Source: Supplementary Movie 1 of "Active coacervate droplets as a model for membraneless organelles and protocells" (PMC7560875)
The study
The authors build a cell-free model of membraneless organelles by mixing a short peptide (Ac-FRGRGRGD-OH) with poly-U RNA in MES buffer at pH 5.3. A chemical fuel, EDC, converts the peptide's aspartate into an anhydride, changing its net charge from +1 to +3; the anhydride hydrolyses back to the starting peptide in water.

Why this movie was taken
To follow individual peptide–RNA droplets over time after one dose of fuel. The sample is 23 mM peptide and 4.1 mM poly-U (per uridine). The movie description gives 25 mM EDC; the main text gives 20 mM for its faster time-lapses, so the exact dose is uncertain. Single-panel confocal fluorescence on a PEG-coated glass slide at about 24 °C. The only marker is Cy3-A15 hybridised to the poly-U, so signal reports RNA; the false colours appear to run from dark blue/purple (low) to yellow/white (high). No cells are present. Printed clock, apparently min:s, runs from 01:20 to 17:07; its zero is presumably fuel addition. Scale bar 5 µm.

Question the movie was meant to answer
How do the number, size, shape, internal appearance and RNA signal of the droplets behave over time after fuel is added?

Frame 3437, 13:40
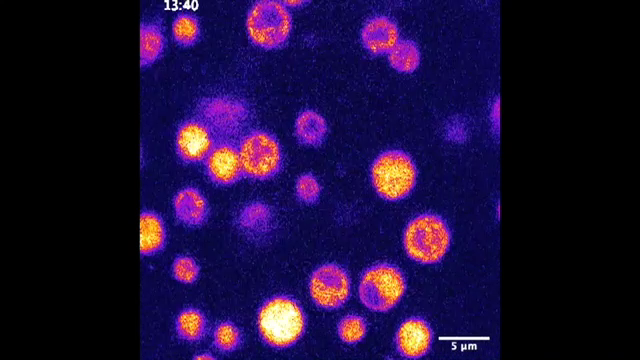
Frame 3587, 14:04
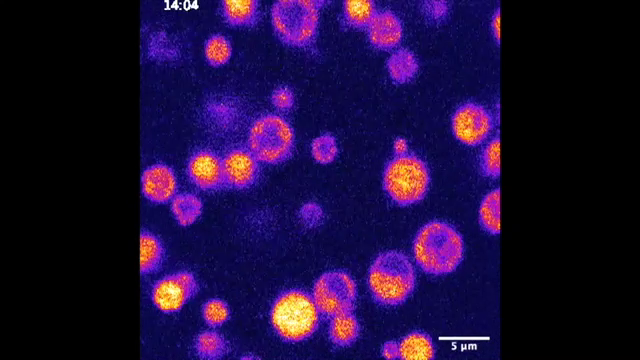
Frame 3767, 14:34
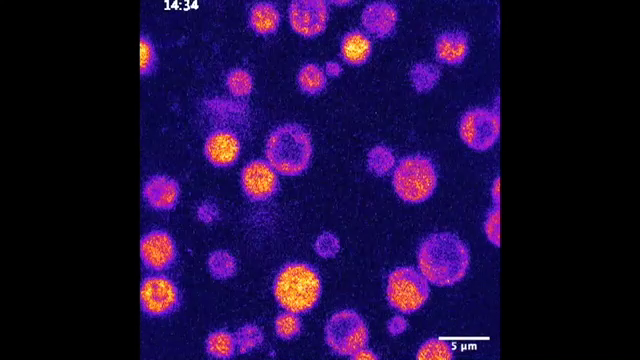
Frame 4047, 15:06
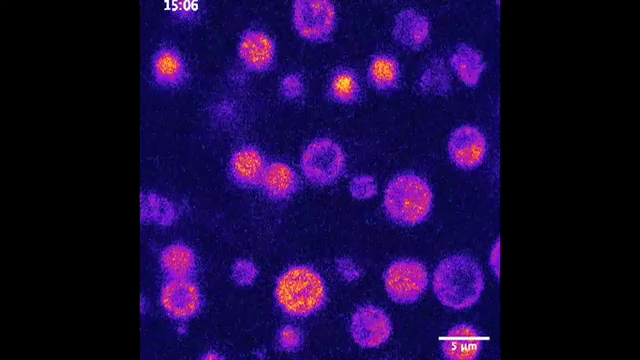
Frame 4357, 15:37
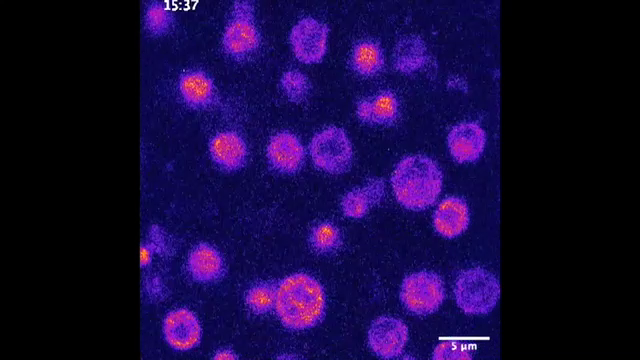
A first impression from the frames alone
A droplet with a large vacuole appears to become filled again and stays filled for about two minutes. Seen: at 13:40 this droplet has a distinct round RNA-poor compartment. At 14:04 about half of it is RNA-poor, and at 14:34 it is still two-sided. By 15:02-15:06 it looks evenly filled, and it looks filled in the sampled frames at 15:08, 15:30, 15:37, 15:52, 15:59 and 16:20, with no obvious loss of width. Its place between the same two neighbours supports its identity, although I link it across sampled frames. The notes explain a brief earlier filling (13:52-13:56) as the vacuole turning out of the focal plane. That is harder to accept for a compartment this large over two minutes. Inference: the vacuole may have burst through its thin rim and been expelled, or been reabsorbed. If so, hollowing is not a one-way route to breakdown, and a droplet can shed its dilute compartment and survive.

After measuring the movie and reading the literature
One hollow RNA droplet loses its visible cavity
As the fuel runs out, one of seven peptide-RNA droplets seen with a large RNA-poor cavity slowly comes to look filled and stays so for about two minutes, but a single optical slice cannot prove that the cavity was lost rather than hidden.

The droplets are dense peptide-RNA liquid that falls apart once the fuel runs low. In most of the large ones a dark, RNA-poor vacuole appears, grows and leaves a thin bright shell. Did one droplet go the other way? The test that would settle it, imaging in depth, cannot be run on this single-plane movie.

The observation holds, for one droplet. I followed it from 13:41 to 17:05, and again in Movie 2, which is the same recording. At 14:00-14:25 roughly half of its section is RNA-poor. The dark part narrows to a lune at the rim, last seen near 14:51. The low/high signal ratio climbs from 0.45 to about 0.8 by 15:00 and stays there. It is 1 of 7 large droplets with a real vacuole; the other six, followed for 529 s in all, never looked filled for more than 9 s (an eighth candidate was only blurred).

Three measurements narrow the claim. The dark region hardly brightened in raw terms: the dense phase faded towards it, and it fills only relative to a fading shared by all droplets. After 16:00 the radius falls from 21 to 18 px. From 16:13 a faint dim lobe lies on one side, which might be a remnant of the compartment.

The cause is untested. The vacuole could have rotated out of the slice, as it evidently did for about six seconds at 13:52-13:57. But its direction changed within 12-24 s, and in a simple simulation at that speed it almost never stayed hidden for 127 s. Slow turning, which some neighbours show, together with a small vacuole and a low slice, would allow it. In favour of real loss are the lack of a clear return and the six neighbours that did not hide. Against a burst, no opening, jet or lasting step in size was seen. The size evidence is mixed: filled neighbours swelled, but two hollow ones did not. Absorption at constant volume is unlikely, since the dense phase was not diluted. I put real loss at about 55% and concealment at about 35%.

The source paper describes vacuole growth, then fragmentation, and the passages and Figs. 3-5 looked at do not show loss. The idea is already in print: in later fuel-driven coacervates vacuole contents are expelled and the shell collapses to a droplet, repeatedly (PMC10582082), and enzyme-cut DNA droplets show cycles of growth and popping (PMC10275875). What is left is one uncertain instance of a known behaviour in a sister system, slow and without a visible burst.

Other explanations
1. Vacuole turned or settled out of the optical plane, about 35%. FOR: transient filling at 13:52-13:57 with return; dense phase not diluted (target/small neighbour 0.94 at 14:10 and 15:10); no step in section width; size wobbles at 14:50-15:03 in this and adjacent droplets suggest height changes. AGAINST: no clear return in 2 min; 0 of 6 other vacuolated droplets hid for more than 9 s. It needs a vacuole of at most about 0.4-0.5 of the droplet radius, a plane below the equator, and slow or held orientation (at best 34%, for vacuole 0.4, plane -0.4, 100 s rotation time). Some neighbours do turn that slowly (cosine 0.77-0.87 at 24 s), so it cannot be dismissed.
2. Dense phase absorbed the vacuole contents at constant volume, about 5%. AGAINST: predicts dilution relative to filled neighbours; none measured.
3. Illusion from fading contrast alone, about 5%. FOR: the raw low level hardly rose. AGAINST: neighbours with equally faded dense phases still show lumens near 0.08-0.15 on the same scale, against 0.30.
4. Identity swap, display change or held-frame artefact, under 2%: tracking continuous, background constant over the event, held annotation frames mostly excluded.

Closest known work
NEAREST: PMC10582082 (opened by passages), fuel-driven coacervate shells. As fuel runs low droplets form vacuoles, and the vacuole interior 'could also be expelled' when the surrounding phase is too thin, collapsing the shell into a droplet, observed repeatedly until dissolution. Same kind of fuel-driven system and same decay phase; differs in the DIC fuel and microfluidic emulsion, and the outcome is stated clearly. Left as new: at most one uncertain instance in the peptide-poly-U system, slow and without a visible burst.
PMC10275875 (opened by passages), enzyme-cut DNA droplets: cycles of vacuole growth and popping with rapid deflation and droplet survival; different material and driving reaction.
PMC9828839 (opened by passages): vacuoles in fuel-driven multiphase coacervates; no loss reported in the passages read.
PMC9400878 (opened by passages): fuel-driven droplets in microfluidics with z-stacks; vacuoles, then decay and division; no refilling in the passage read.

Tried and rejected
Inferno, plasma, magma and other colour tables did not fit the video colours; a lightness scale was used. Fixed-threshold diameter was biased by brightness and replaced by a steepest-edge radius. A possible second case at lower left was rejected: its low ratio comes from blur, and pictures show a filled droplet beside a hollow one. Frame-to-frame size fluctuations were not strongly shared (correlations -0.11 to 0.37) and whole-field sharpness showed no clear step at the event, so a global focus change was not established. Edge sharpness gave no sign of a near-pole section (0.09-0.10 versus 0.09-0.12 in other large droplets).

